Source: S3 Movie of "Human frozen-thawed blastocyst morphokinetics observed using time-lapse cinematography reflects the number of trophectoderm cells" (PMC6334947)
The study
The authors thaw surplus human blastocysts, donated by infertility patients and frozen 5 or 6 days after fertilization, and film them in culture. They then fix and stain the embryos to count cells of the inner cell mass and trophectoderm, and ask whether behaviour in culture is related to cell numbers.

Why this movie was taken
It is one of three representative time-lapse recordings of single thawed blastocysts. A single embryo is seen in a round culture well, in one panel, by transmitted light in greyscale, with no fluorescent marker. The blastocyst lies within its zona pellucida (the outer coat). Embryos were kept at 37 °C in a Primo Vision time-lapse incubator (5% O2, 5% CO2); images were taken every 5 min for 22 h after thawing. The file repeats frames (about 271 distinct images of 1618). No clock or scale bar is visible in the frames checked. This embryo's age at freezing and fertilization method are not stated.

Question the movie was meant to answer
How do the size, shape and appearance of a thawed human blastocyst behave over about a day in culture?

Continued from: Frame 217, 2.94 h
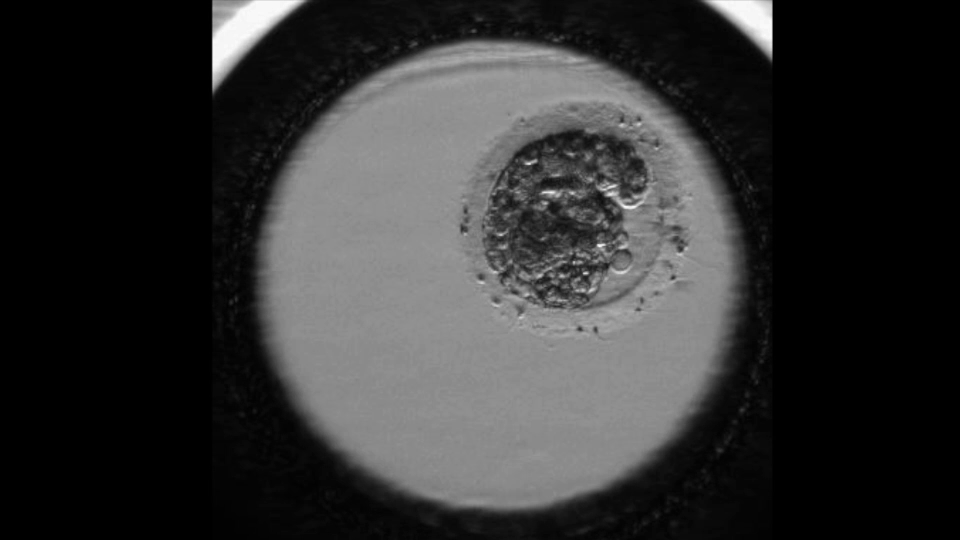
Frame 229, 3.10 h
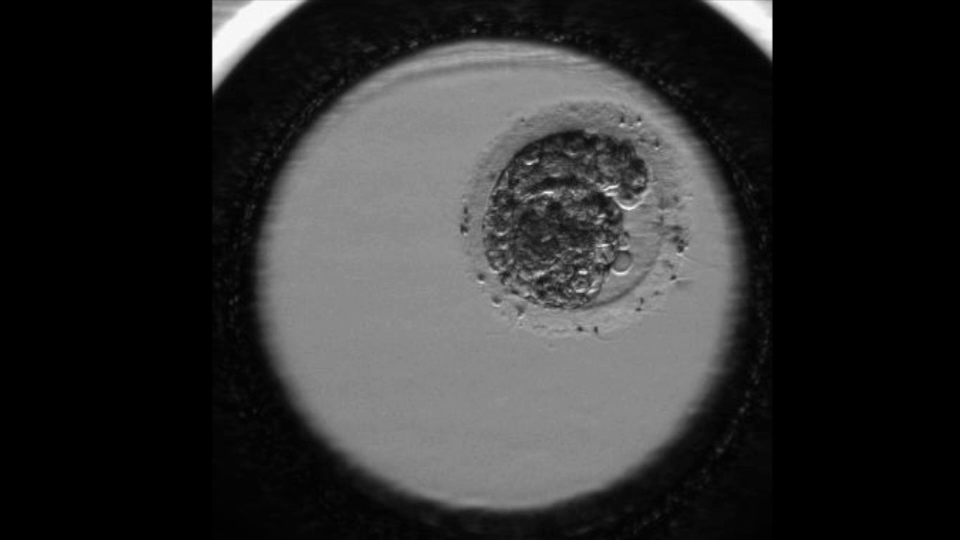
The blastocyst keeps its compact volume, but the slack tissue inside it is refolding around a longer furrow. By 3.02 h the short bright strip under the arc has lengthened toward the far side, and by 3.10 h it forms a smoother curve reaching close to the notch, so the dense lobe and the cells above it look more clearly set off from the mass below. Cortical tension drawing cells on either side into separate groups could do this, as could a fold tilting into focus. The pale oval beneath the notch is replaced by granular tissue by 3.02 h, which favours a transient fold over a fluid pocket.

On the lower flank, rounded bodies reappear at 3.02 h, then give way to a tighter cluster around one ring-shaped body, continuing the blebbing or cell rearrangement there. The clear vesicle persists, and the wall still does not advance into the fluid crescent, so net re-expansion remains undetected.

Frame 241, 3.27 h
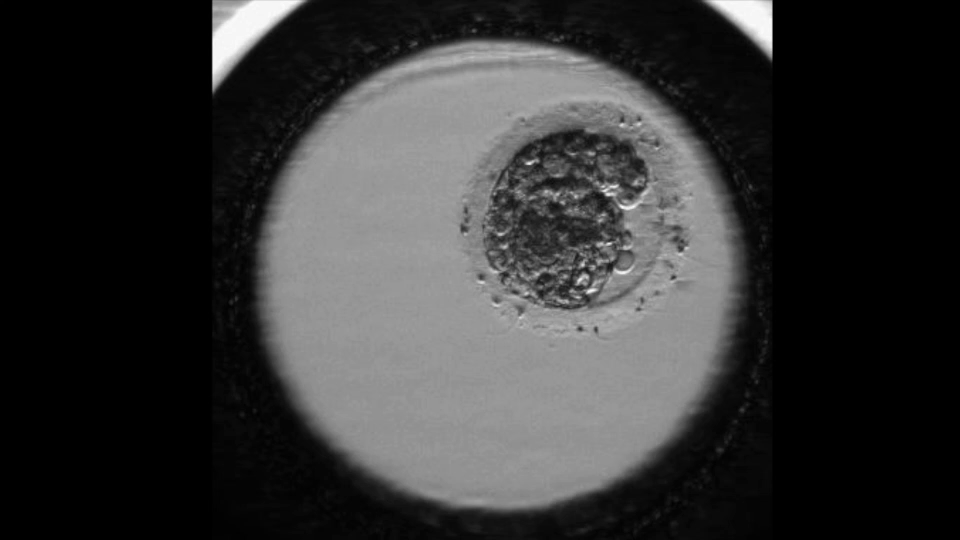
The blastocyst keeps its compact volume while its slack inner tissue refolds and cells near the attached wall stand out more individually. The long furrow loses its smooth curve by 3.19 h, leaving a shorter bright strip, and by 3.27 h a broad granular band crosses the same region. This weakens my 3.10 h suggestion that cells were being drawn into lasting separate groups; a transient fold fits better.

Between that band and the zona, a rounded profile emerges by 3.19 h and sharpens by 3.27 h. It may be a trophectoderm cell rounding up as tension in the unstretched epithelium changes, or a deeper cell coming into focus; brighter illumination at 3.27 h adds contrast.

On the lower flank, the ring-shaped body gives way to small, crowded profiles, then to a bright body beside a dark crease, so surface remodelling continues. The clear vesicle persists, and the wall still does not advance into the fluid crescent, so I see no net refilling.

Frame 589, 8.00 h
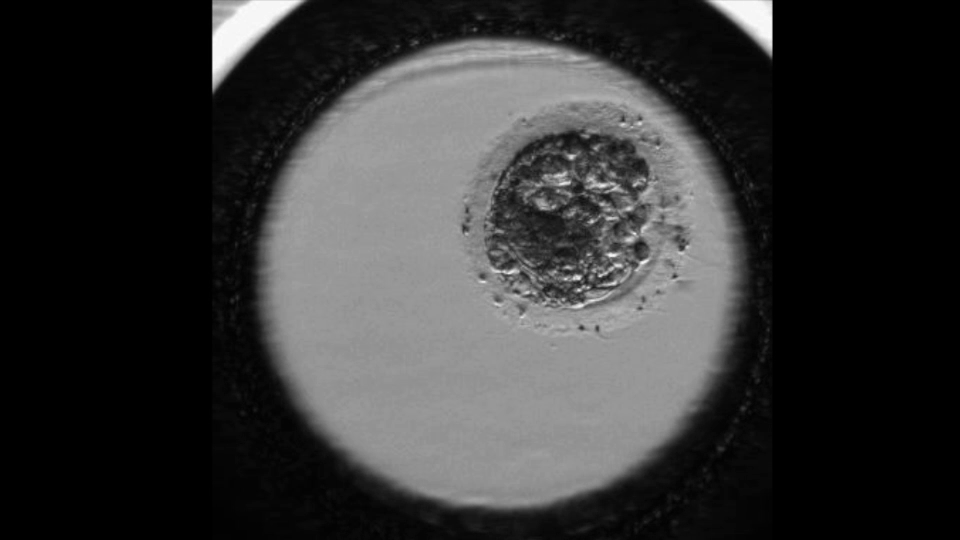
The blastocyst has partly re-expanded: its retracted wall now reaches well into the fluid crescent. After little change to about 5.2 h, the flank moves outward clearly between about 5.3 and 6.3 h and creeps on from there. Pale clefts open beneath the dense lobe from about 5.9 h and persist. Trophectoderm pumping has probably begun to outpace leakage, perhaps with relaxing cortical tension, although cell spreading could contribute, because no single smooth cavity is visible.

The clear vesicle is taken into the advancing outline between about 5.9 and 6.2 h, so the wall may have enveloped it or the vesicle may have been a swollen cell of the wall. At about 7.4 h a rounded body emerges in the notch beneath the lobe within one five-minute step, and a second, darker one stands out on the flank from about 7.8 h; they may be rounding cells or fragments being squeezed out.

Fluid pressure is probably still low. Cells on the advanced flank remain knobbly rather than stretched thin, and the zona has not widened. The centre darkens progressively from about 5.5 h, as cells there pack together or deteriorate.

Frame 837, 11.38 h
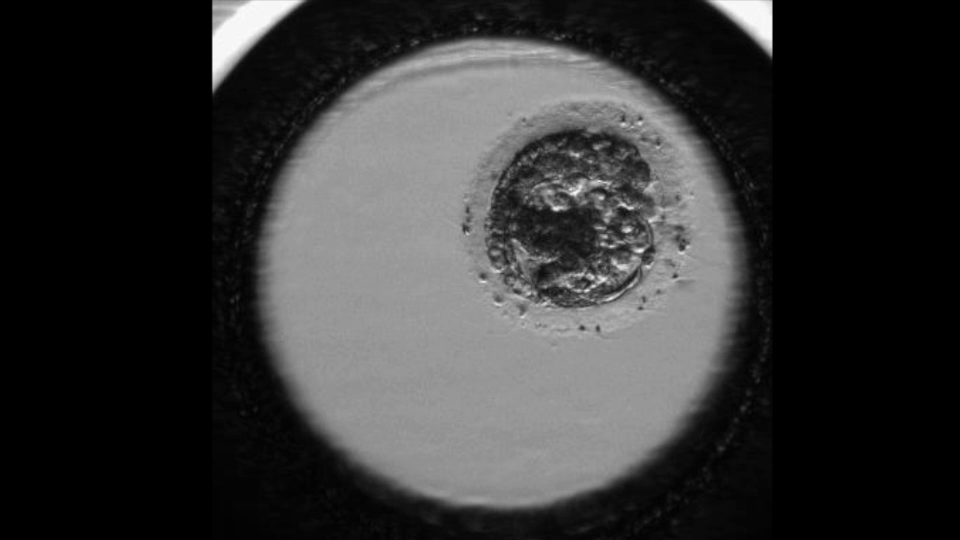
The blastocyst is re-forming internal fluid spaces and a taut outer wall after first shedding material from its flank. Between 8.00 and 8.08 h the knobbly flank draws in slightly and becomes a smooth arc, leaving the dark body and the paler body in the notch outside it. That favours excluded cells or fragments over cells of the wall. The wall then advances between about 8.6 and 9.3 h and again from 10.1 h, so by 11.3 h mid-flank has regained about 70% of the distance lost after thaw. Its lower part is a smooth, thin contour close to the zona, which suggests trophectoderm cells flattening as pumping and sealing recover; the dark body is squeezed between wall and coat.

Inside, the darkening centre has become a granular clump, sharply set off from its surroundings and little larger after about 10 h. It may be inner cell mass, or folded epithelium and poorly surviving cells; brightfield cannot tell. Between it and the attached wall, narrow creases open from about 11.0 h into a smooth, triangular pale pocket. Fluid collecting between cell layers fits this gradual opening, though a fold pulled taut could look similar.

The zona has not widened, so pressure on it is probably still low.

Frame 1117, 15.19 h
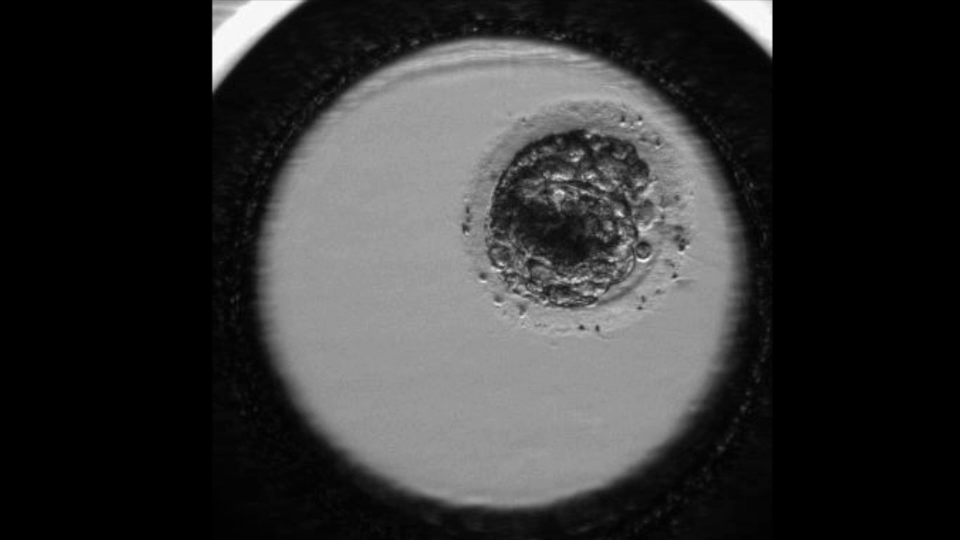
The blastocyst loses volume again, slowly and in two stages: the flank withdraws from the zona between about 11.6 and 12.1 h, nearly holds until 13.7 h, then draws in further to about 14.4 h, reopening the fluid crescent. The recovery of pumping and sealing I inferred at 11.38 h was therefore not sustained. The triangular pale pocket fills with granular tissue, as expected if cavity fluid escaped. In another embryo of this study, a collapse was complete within about 10 minutes; a loss spread over nearly three hours fits leakage outpacing pumping better than one sudden contraction, though weak, repeated contractions could do the same. The zona keeps its size.

As the wall retreats, the dark body is left in the crescent as a separate sphere, with a paler rounded body still in the notch, which strengthens the case for excluded cells or fragments.

From about 14.6 h the mid-flank beside the sphere edges outward by 2-3% of the embryo's diameter, and the border facing the dense lobe becomes a smoother, continuous arc by 15.19 h, while the lowest part of the flank is still withdrawn. Slight refilling has probably begun, although tension tightening slack epithelium could smooth the arc too.

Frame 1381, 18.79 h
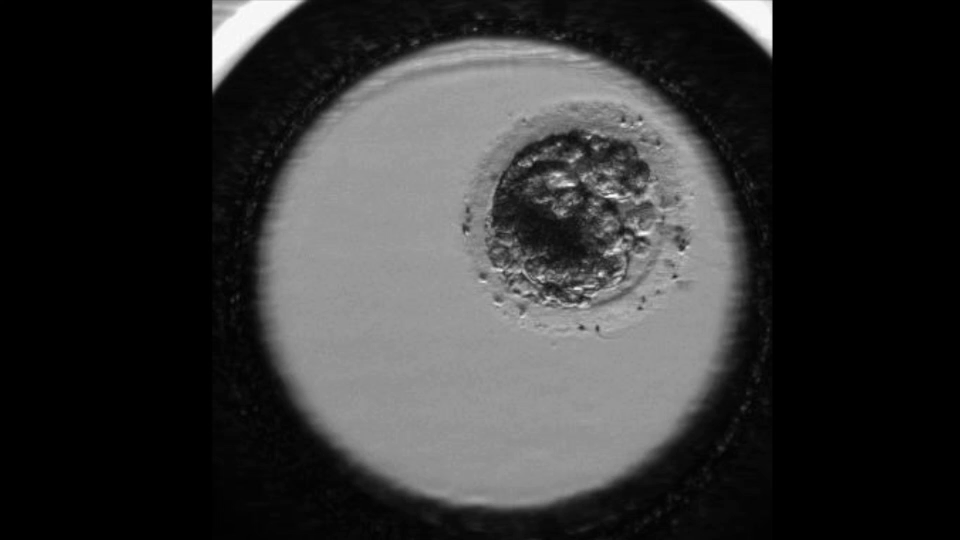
The blastocyst re-expands once more and then collapses again. From 15.2 h its flank moves steadily outward, and by 16.3-16.5 h it is almost back at its starting position against the zona, leaving only a sliver of the fluid crescent, with the excluded sphere squeezed between wall and coat. Pale spaces open around the dark clump and behind a thin stretch of flank, as expected if trophectoderm cells are again pumping fluid and being stretched flat. This is the fullest expansion since thaw, so pumping and sealing still work for a time. The zona does not widen, so the gain fills existing space without stretching the coat.

From about 16.7 to 18.2 h the flank withdraws again, the pale spaces close and the sphere is freed. Loss over about an hour and a half fits leakage, or gradual contraction, rather than a single abrupt collapse. By 18.24 h the arc facing the dense lobe has broken up into knobbly cells divided by deep furrows; without fluid pressure, cortical tension probably rounds them, though weakened adhesion after freeze-thaw damage could look similar.

To 18.79 h the overall outline barely changes. The sphere now adjoins other rounded bodies, and brightfield cannot tell whether the dark interior is inner cell mass or crowded or dying cells.

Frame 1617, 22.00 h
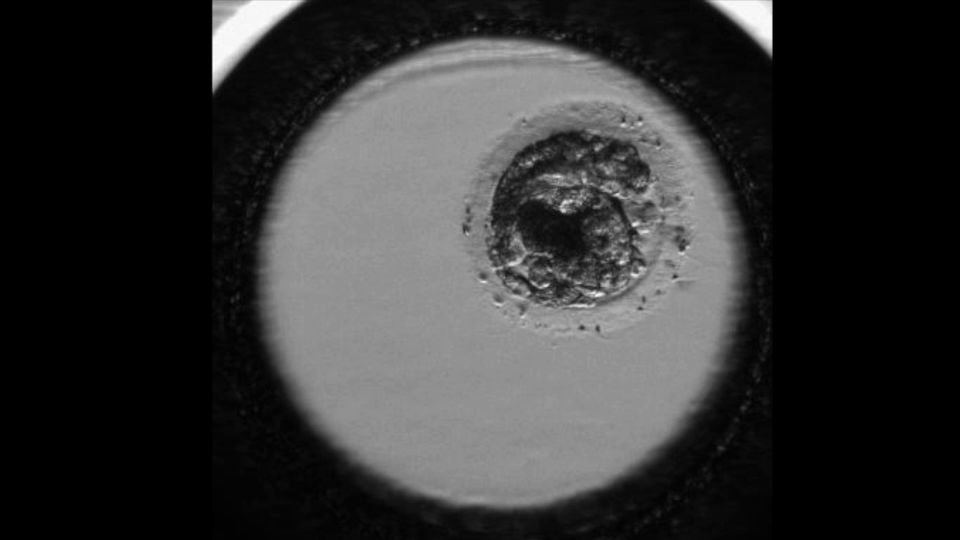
The blastocyst ends the recording still far from full expansion, but it is probably regaining a little internal fluid and tension. By 21.46 h the knobbly, furrowed shoulder beside the notch has become a smoother arc, and the flank below it has edged outward into the fluid crescent. Over the next half hour a pale wedge between the dark clump and the attached wall widens and joins a narrow crease, while the clump's border sharpens.

This resembles the pocket at 11.38 h, so trophectoderm cells may again be pumping fluid between layers and flattening; cells pulling apart under tension could also open such a gap. The clump's sharp return suggests a cohesive group of cells, but not whether they are inner cell mass or dying. Rounded bodies persist in the notch, outside the smooth arc, again favouring excluded cells or fragments.

The zona has neither thinned nor opened, so the partial expansions seen here have not generated sustained pressure. The late remodelling indicates some cells are still active, but it does not predict the cell counts.

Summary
A blastocyst's volume reflects a balance: in mammalian blastocysts, trophectoderm pumps ions, water follows, and tight junctions hold the fluid, while leaks or actomyosin contraction release it. This embryo began losing volume as soon as filming started. By about 1.1 h one flank had withdrawn steadily by roughly a sixth of the embryo's diameter, opening a fluid crescent and a notch beside a dense lobe, while the opposite wall stayed against the coat. From 1.1 to 3.3 h volume held nearly steady as slack tissue refolded and bleb-like bodies came and went.

It then went through repeated, incomplete expansions. The flank advanced from about 5.3 h, became smooth at 8.1 h as two rounded bodies were left outside it, and regained about 70% of the lost distance at mid-flank by 11.3 h. It withdrew in two stages between 11.6 and 14.4 h, re-expanded almost to its starting outline at 16.3-16.5 h, and withdrew again by 18.2 h. A small outward movement followed after about 20.6 h. The zona neither widened appreciably nor opened.

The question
The movie answers this for one embryo. It did not expand steadily: it shrank (0.00 versus 1.42 h), stayed compact while remodelling (2.45 and 3.27 h), re-expanded (8.00 to 11.38 h), withdrew (by 14.4 h), re-expanded more fully (16.4 h), withdrew again (18.24 h) and ended incompletely expanded (22.00 h). Its shape changed from nearly round to notched and lobed, and its interior from folded and granular to one containing a dark clump. No large, clear cavity or hatching was seen after the first collapse. Its later withdrawals took about 1.5 to 3 h, whereas another embryo of this study collapsed within about 10 minutes and expanded enough to thin its zona. One embryo in one focal plane cannot show what is typical, measure volume accurately, or relate behaviour to cell number.

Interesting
1. Withdrawal was slow, repeated and one-sided: the same flank retracted each time while the other stayed near the zona. A recurrent leak in that part of the trophectoderm, or adhesion of the other side to the coat, could cause this. The asymmetry and slow timing are clear, their cause unknown. Live actin imaging, a tracer for junction leakage and local release from the zona would separate these.

2. The centre darkened from about 5.5 h and formed a cohesive clump by about 10 h that persisted through every expansion and withdrawal. It could be compacting inner cell mass, folded trophectoderm or dying cells. The persistence is fairly certain, identity is not. Staining this embryo for NANOG/SOX2, GATA3/CDX2 and cleaved caspase-3, with three-dimensional imaging, would test it.

3. Two rounded bodies emerged at the flank at about 7.4 and 7.8 h, were left outside the smooth wall by 8.1 h, and rounded bodies remained outside to the end. They may be damaged cells or anucleate fragments. Exclusion is likely, though overlap complicates it. In human blastocysts, expelled debris often differs in chromosome content from the embryo [PMC7539487]. DNA and membrane dyes, then single-cell sequencing of any nucleated bodies, would test that here.

